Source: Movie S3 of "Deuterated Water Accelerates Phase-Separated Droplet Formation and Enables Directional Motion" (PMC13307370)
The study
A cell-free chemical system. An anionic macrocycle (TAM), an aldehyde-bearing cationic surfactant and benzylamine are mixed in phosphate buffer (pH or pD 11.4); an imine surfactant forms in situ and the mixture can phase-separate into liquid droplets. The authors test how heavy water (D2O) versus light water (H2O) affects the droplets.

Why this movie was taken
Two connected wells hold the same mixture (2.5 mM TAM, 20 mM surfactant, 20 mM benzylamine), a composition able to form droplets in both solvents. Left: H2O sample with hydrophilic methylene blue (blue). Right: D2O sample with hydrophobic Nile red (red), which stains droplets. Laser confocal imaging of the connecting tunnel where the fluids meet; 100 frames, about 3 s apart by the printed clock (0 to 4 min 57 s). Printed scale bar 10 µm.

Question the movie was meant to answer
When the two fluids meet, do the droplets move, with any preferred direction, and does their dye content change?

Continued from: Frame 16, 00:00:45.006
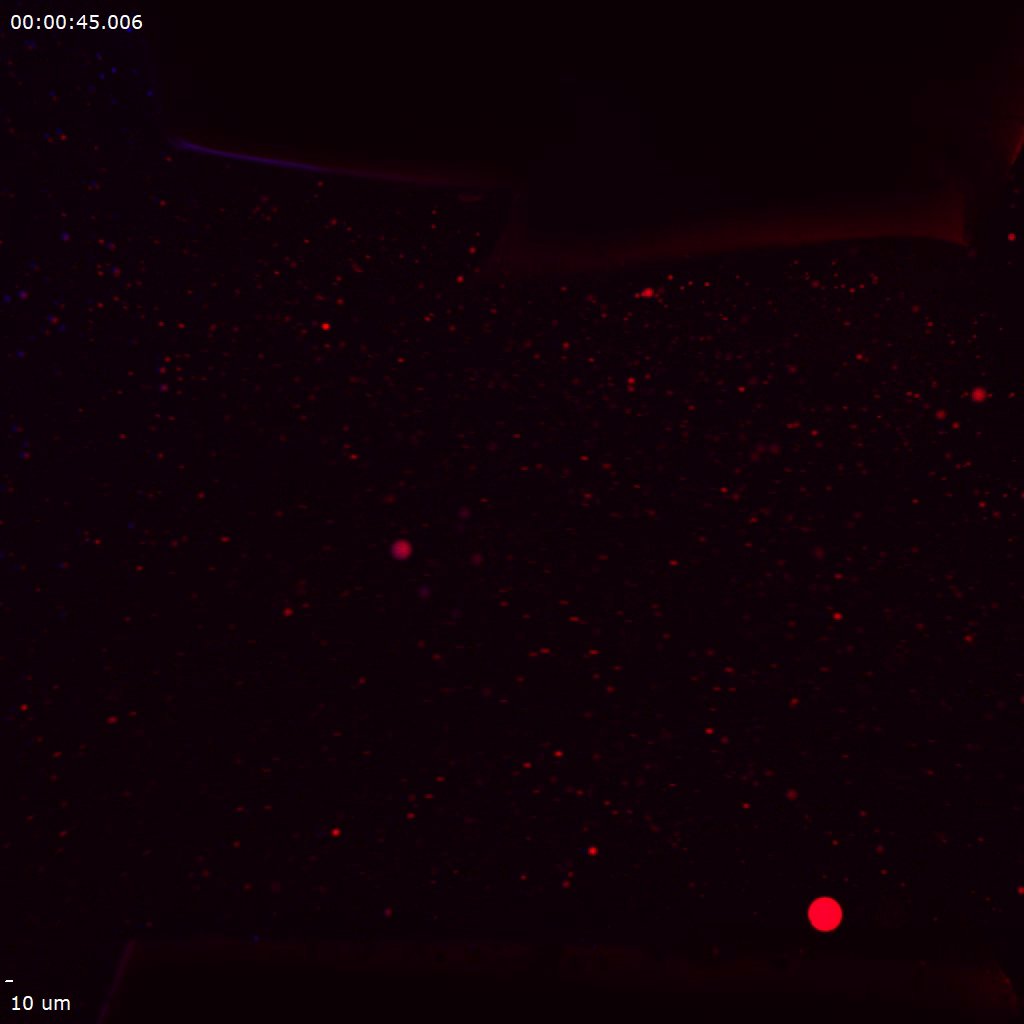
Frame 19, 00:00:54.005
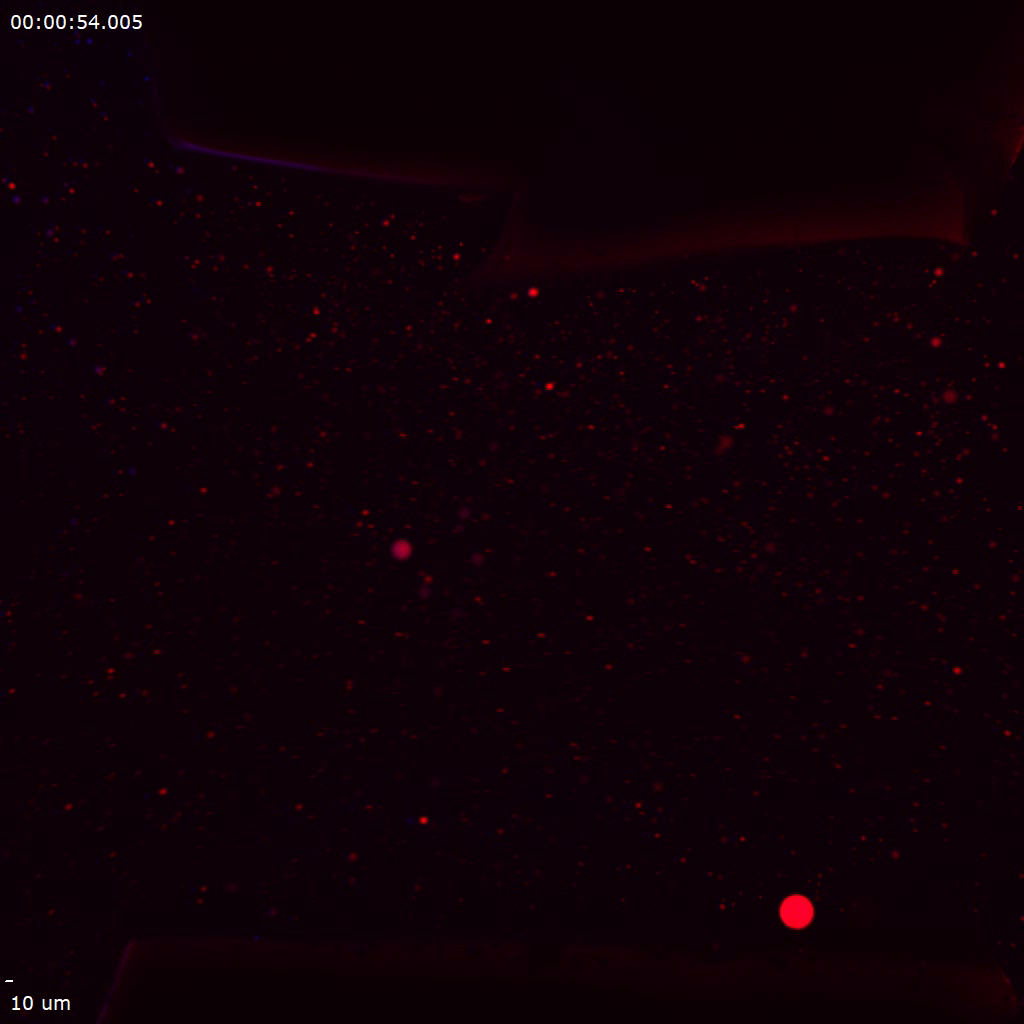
D2O fluid still drives droplets toward the H2O well, but the current is now weakening, probably as the remaining pressure or level difference drains. Two probable droplet tracks near opposite tunnel edges slow together over successive 3 s steps: a faint one beside the largest from about 70 to 57 to 46 µm, and a bright one near the far edge from about 59 to 48 to 43 µm. The largest droplet drops from about 14 to 8 µm per step without changing size. Parallel slowing fits fading bulk flow, and the steady drift described earlier did not last. A likely mid-tunnel track still covers about 160 to 170 µm per step, so strong velocity differences remain.

Nile red droplets keep spreading into the H2O mouth, where methylene blue is fading, as expected from displacement and dilution. The attached mid-tunnel droplet holds both dye signals steady, so its exchange with the incoming fluid has probably reached a balance. Its unchanged Nile red despite repeated scanning also shows that bleaching is slow, or is offset by fresh dye.

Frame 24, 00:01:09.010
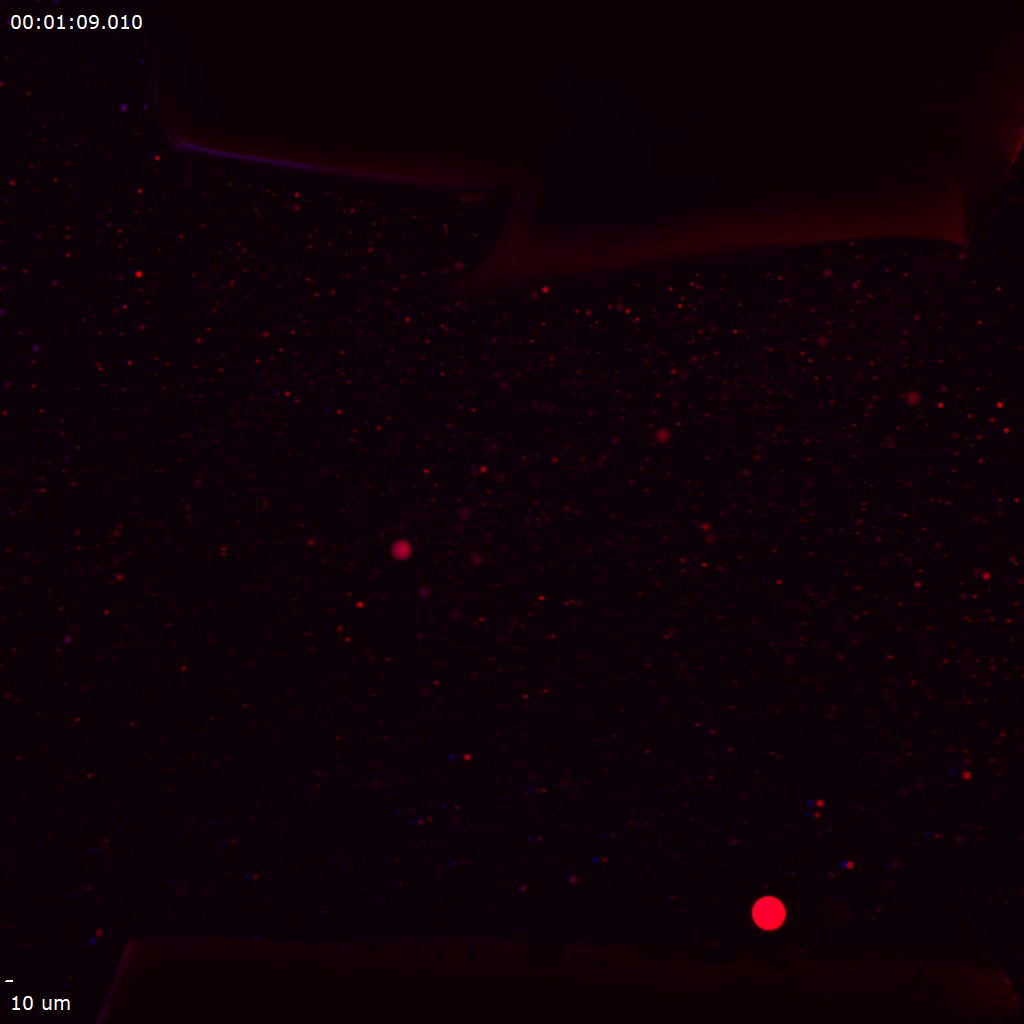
Methylene blue is now arriving from the D2O side. Several droplets entering near the largest one show Nile red with a methylene blue-channel spot just ahead in the flow, as expected if one moving droplet is scanned in each channel in turn. In the strongest of them that spot approaches half the Nile red signal, against little more than a tenth in earlier D2O droplets, so it exceeds bleed-through. These droplets probably took up dye carried into the D2O well by the earlier surge. Slightly more methylene blue haze and fewer Nile red droplets along that edge suggest such mixed fluid is returning. The largest droplet so far adds only about 10% to its bleed-through signal.

The current still runs toward the H2O well, fading gently: a probable track beside the largest droplet covers about 60, 55, then 52 µm per 3 s. The largest averages about 7 µm per step at constant size. Two blurred droplets creep at roughly 10 and 16 µm, probably in slow fluid near a surface.

A small droplet briefly overlaps the attached mid-tunnel one, which then looks unchanged, so passing at another depth fits better than fusion.

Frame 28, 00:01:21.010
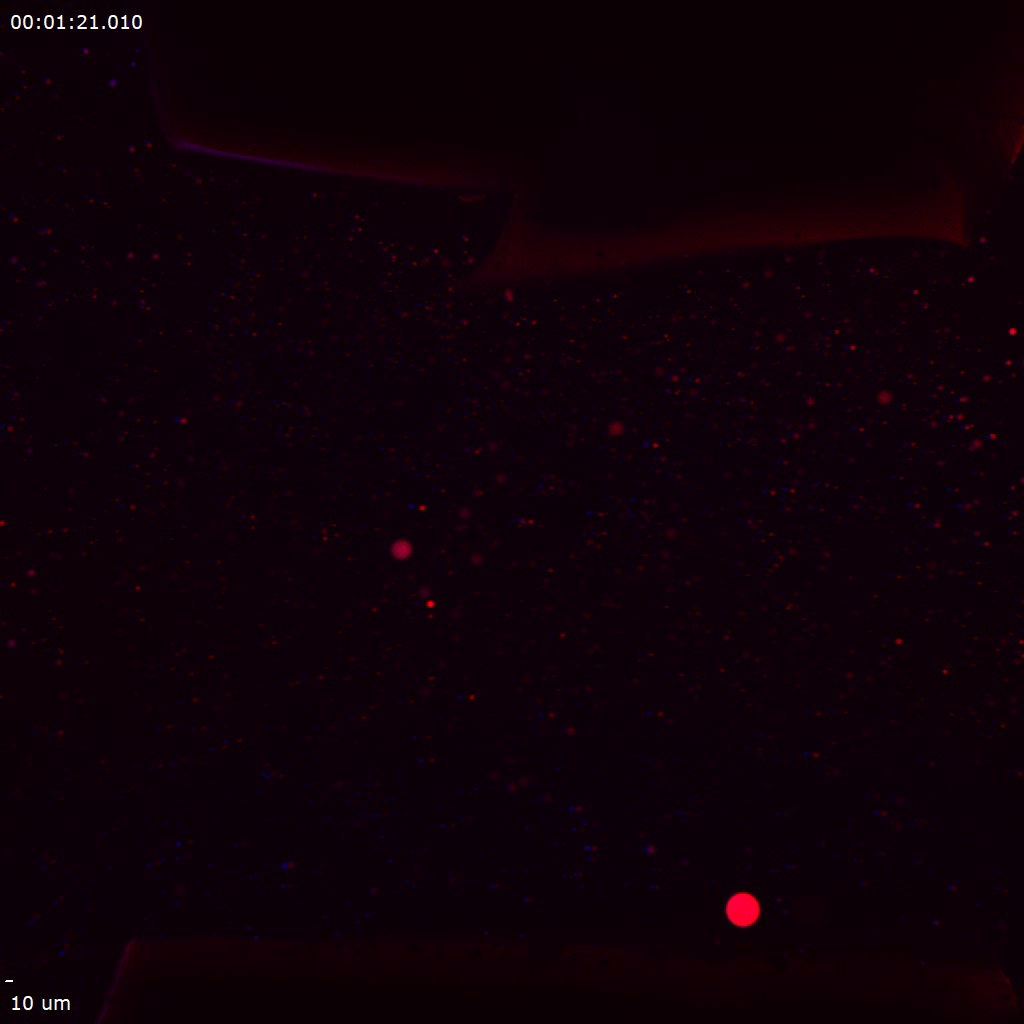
The returning D2O-side current is still draining toward the H2O well, and its weakening reaches several depths or lanes at once. A droplet beside the largest one slows from about 80 to 70, 63 and 56 µm per 3 s, and one farther from that edge from about 130 to 105 to 98 µm. The largest creeps 35 µm in all, its size unchanged. Proportional slowing of small droplets fits fading bulk flow, with no sign of a separate isotope-driven velocity.

Fluid along that edge now carries more methylene blue puncta and fewer bright Nile red droplets, supporting return of mixed fluid. The two-channel offset shrinks as the tracked droplet slows, strengthening the view that one moving droplet carries both signals. The typical methylene blue to Nile red ratio of moving droplets has risen from about 0.13 to 0.3 within 12 s, which a fixed bleed-through would not produce. The largest droplet's methylene blue-channel signal is now roughly a quarter above its starting level, perhaps the first uptake, though its Nile red is clipped and cannot rule out bleed-through. The attached mid-tunnel droplet shows no clear change.

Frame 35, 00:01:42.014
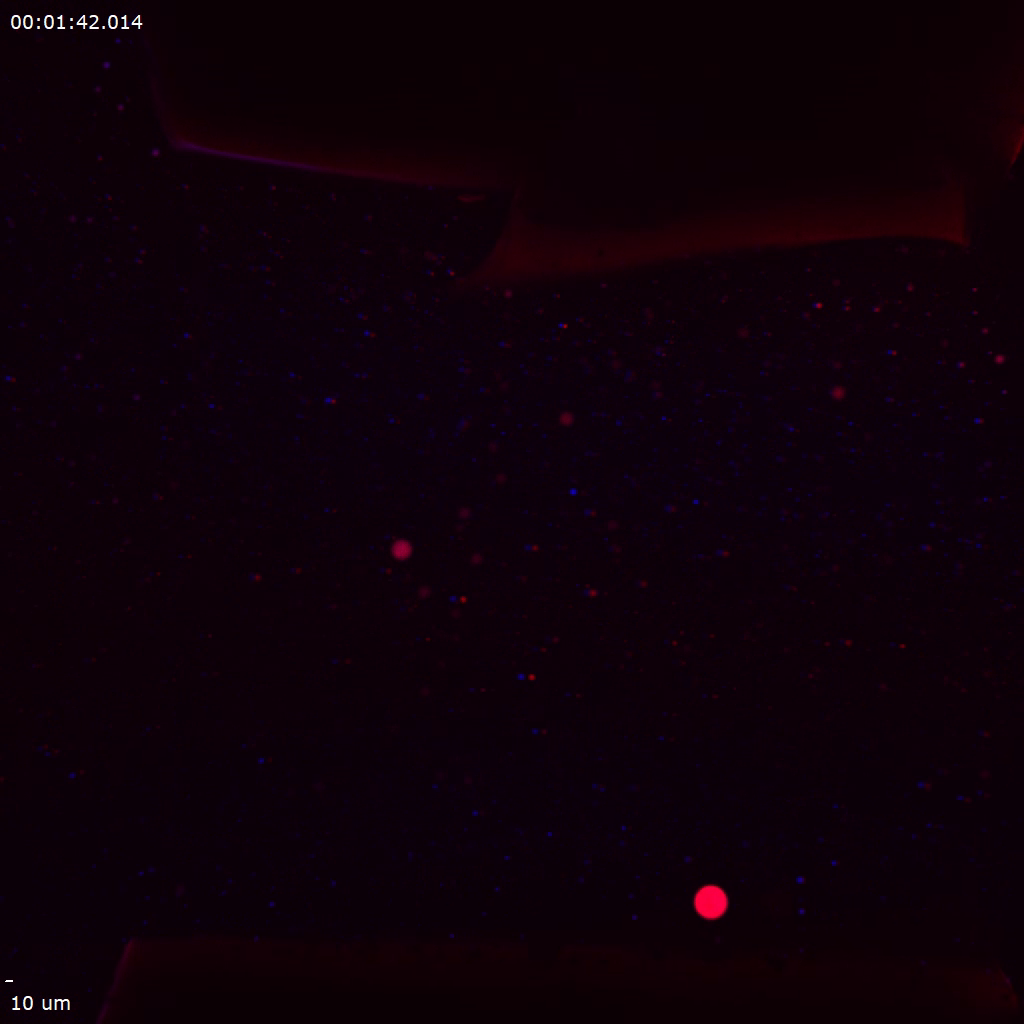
The current returning to the H2O well now brings methylene blue across much of the tunnel, not just along the edge by the largest droplet. From the start of this interval its puncta appear farther into the tunnel and then multiply, with slightly more haze, while bright Nile red droplets become scarcer. Mixed fluid from the earlier surge probably reached these faster lanes later because it had been carried farther into the D2O well.

Fast droplets often show Nile red with methylene blue 10 to 20 µm ahead, consistent with one moving droplet carrying both dyes. Many other puncta show only methylene blue. They may be returning H2O-side droplets with little Nile red uptake, though weak uptake could go undetected.

The largest droplet has now probably begun taking up methylene blue: its signal in that channel is about half again its pre-contact level and is strongest on the side facing the D2O well. The attached droplet gains little methylene blue but has lost about 7% of its Nile red.

The flow is still fading: the largest droplet slows from about 12 to 3–5 µm per 3 s at constant size, and a probable neighbour from about 60 to 50 µm. Nothing moves against the current.

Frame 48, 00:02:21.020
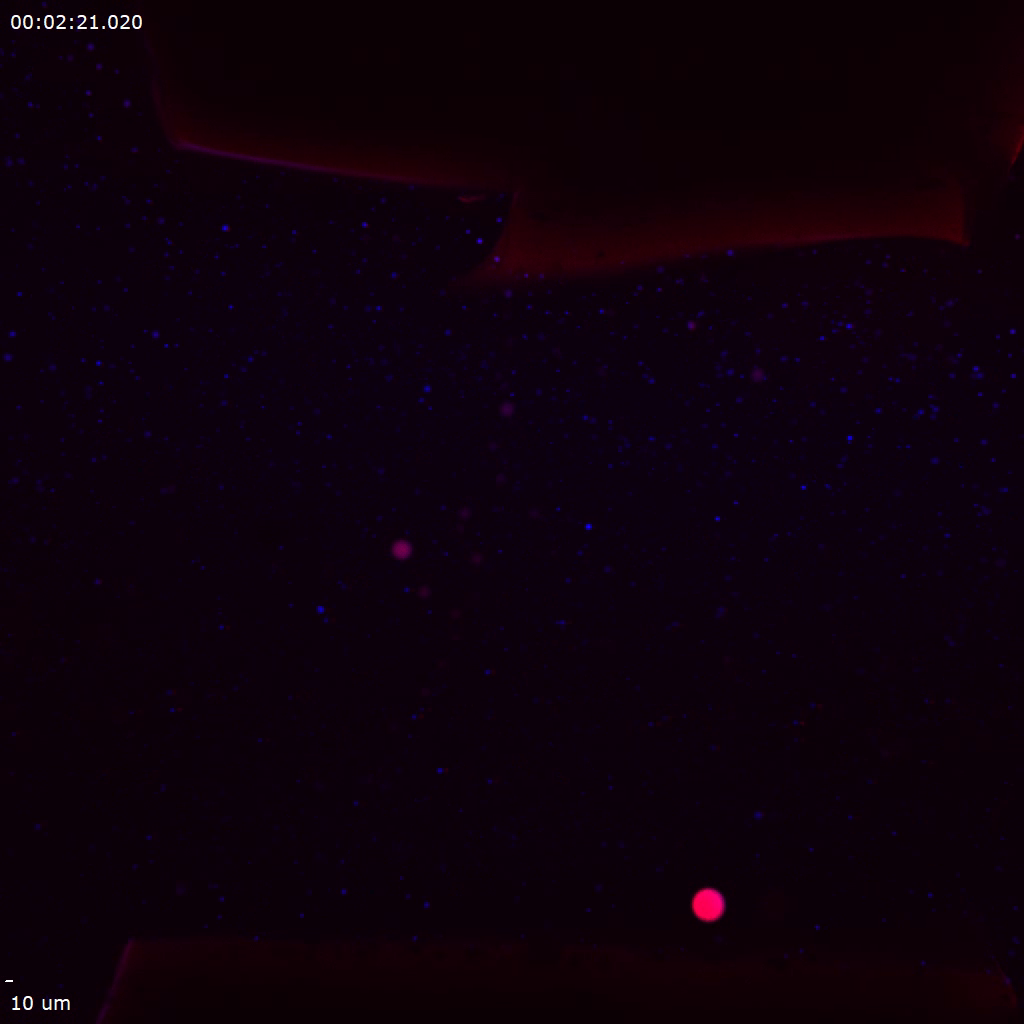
The D2O-side droplets that remain appear to be taking up methylene blue from the fluid streaming past them. The largest droplet has all but stopped, shifting only about 5 µm in 39 s without clear change in size, while its methylene blue signal rises gradually, most on the side facing the D2O well. At this speed, displacement between channel scans cannot explain that asymmetry; dye arriving in returning fluid and spreading slowly through a viscous droplet probably can. Bleed-through is unlikely without a matching Nile red rise, though clipped Nile red signal could hide one.

The attached mid-tunnel droplet also gains methylene blue, by about half, while its Nile red falls by about a quarter. It lost methylene blue and gained Nile red when D2O fluid first swept in, so its exchange appears to reverse with the surrounding supply. Bleaching could contribute, but its Nile red had held steady under the same scanning from about 39 to 75 s.

Fluid across the tunnel now carries mostly methylene blue puncta, probably returning H2O-side droplets and mixed fluid, and few bright Nile red droplets. They still travel about 50 to 110 µm per 3 s toward the H2O well, whereas two blurred droplets creep, slowing to roughly 6 and 8 µm, probably in slow fluid near a surface.

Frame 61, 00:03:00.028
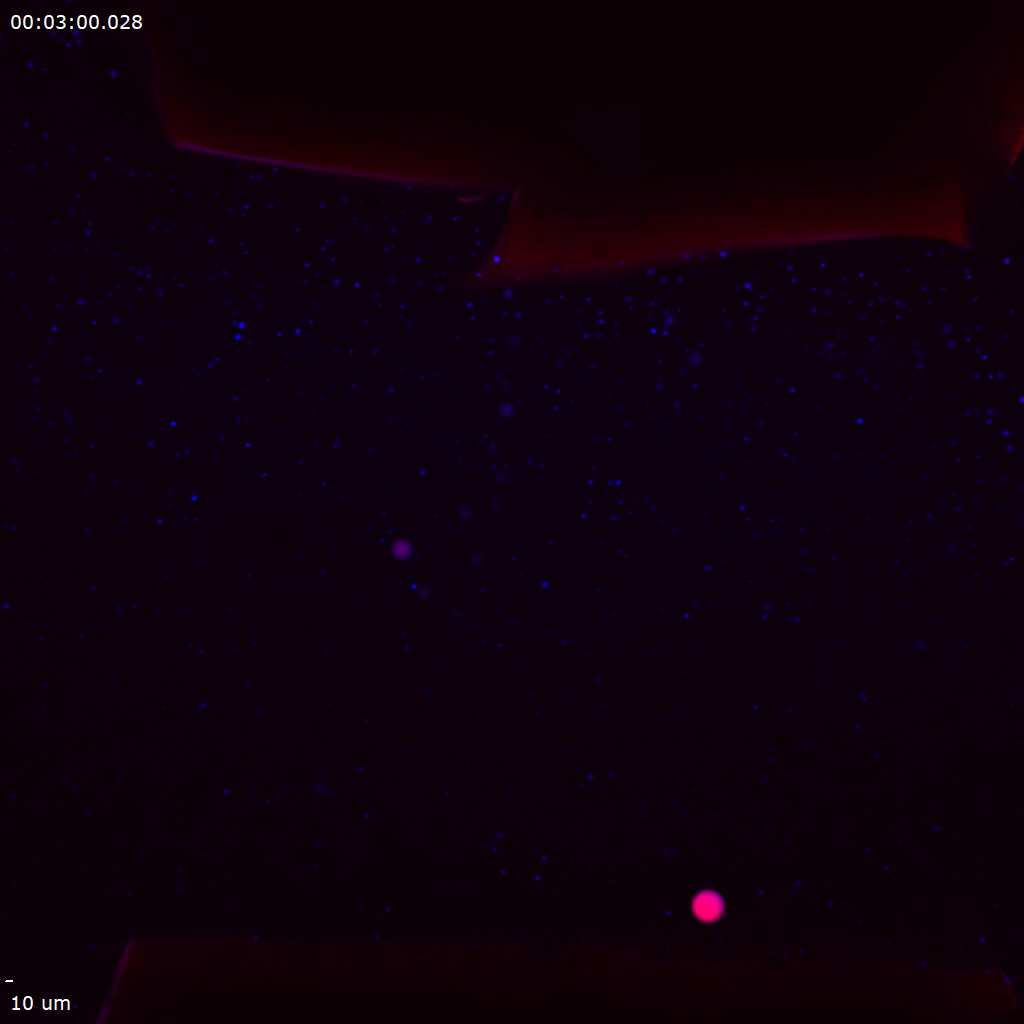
The D2O-side droplets keep exchanging dye with the fluid around them, and the small ones seem to change fastest. Over 39 s the attached mid-tunnel droplet and several faint neighbours lose much of their Nile red signal and become dominated by methylene blue. The largest droplet stays bright in Nile red, while its methylene blue rises and now extends across its width. Its Nile red first drops below the detector's ceiling on the sides facing the D2O well and mid-tunnel, where methylene blue is also stronger. A higher surface-to-volume ratio would speed exchange in small droplets. Bleaching could add to the Nile red fall, but the attached droplet's earlier steadiness under the same scanning makes it unlikely to be the main cause unless fresh dye was then replacing it.

The current continues: mid-tunnel methylene blue puncta still travel roughly 55 to 80 µm per 3 s toward the H2O well. A blurred droplet, probably in slower fluid, covers only about 6 to 8 µm per 3 s and shows the same dye shift. The largest droplet barely moves and keeps its size. Motion still looks like bulk flow.

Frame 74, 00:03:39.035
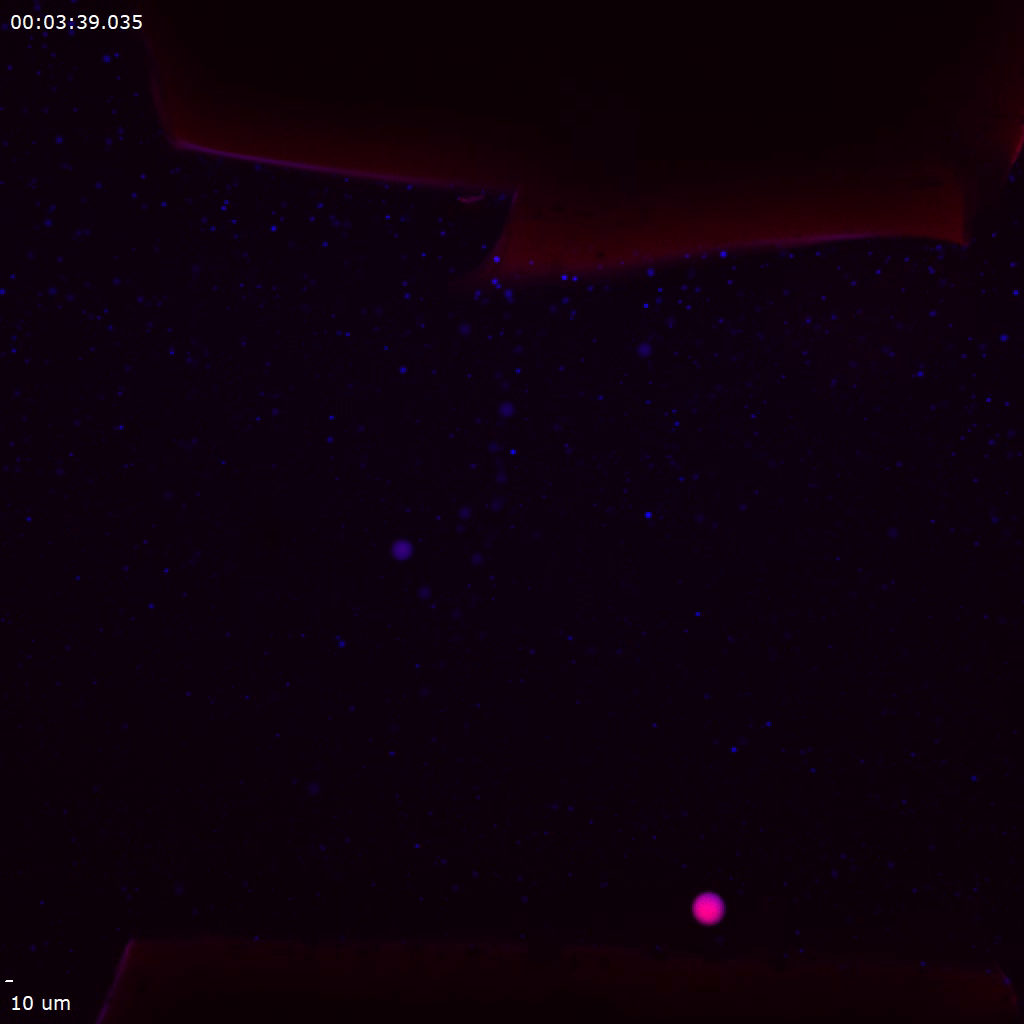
The droplets left from the D2O sample keep exchanging contents with the mixed fluid while staying intact. In the largest one, methylene blue now extends through the whole cross-section, somewhat stronger on the side facing mid-tunnel, while Nile red dominates the centre and is weakest toward the rim. Nile red has fallen most on the mid-tunnel and D2O-well sides, broadly where methylene blue is stronger. That fits exchange working inward from the surface washed by passing fluid. The clipped centre exaggerates the contrast, since even uniform dimming would show first at the edge, but it would not by itself make the two sides differ. The smaller attached mid-tunnel droplet shifts gradually toward methylene blue throughout, and its faint stationary neighbours follow, again consistent with faster exchange at small size. The fate of any lost Nile red is unclear, since passing puncta show little.

The current keeps fading: a blurred droplet still creeps toward the H2O well, slowing from about 6.5 to 5 µm per 3 s. The largest shifts only about 3 µm, toward the nearby tunnel edge, at constant size. Methylene blue puncta thin out in mid-tunnel, perhaps by settling or a poorer supply. No droplet shows isotope-directed propulsion.

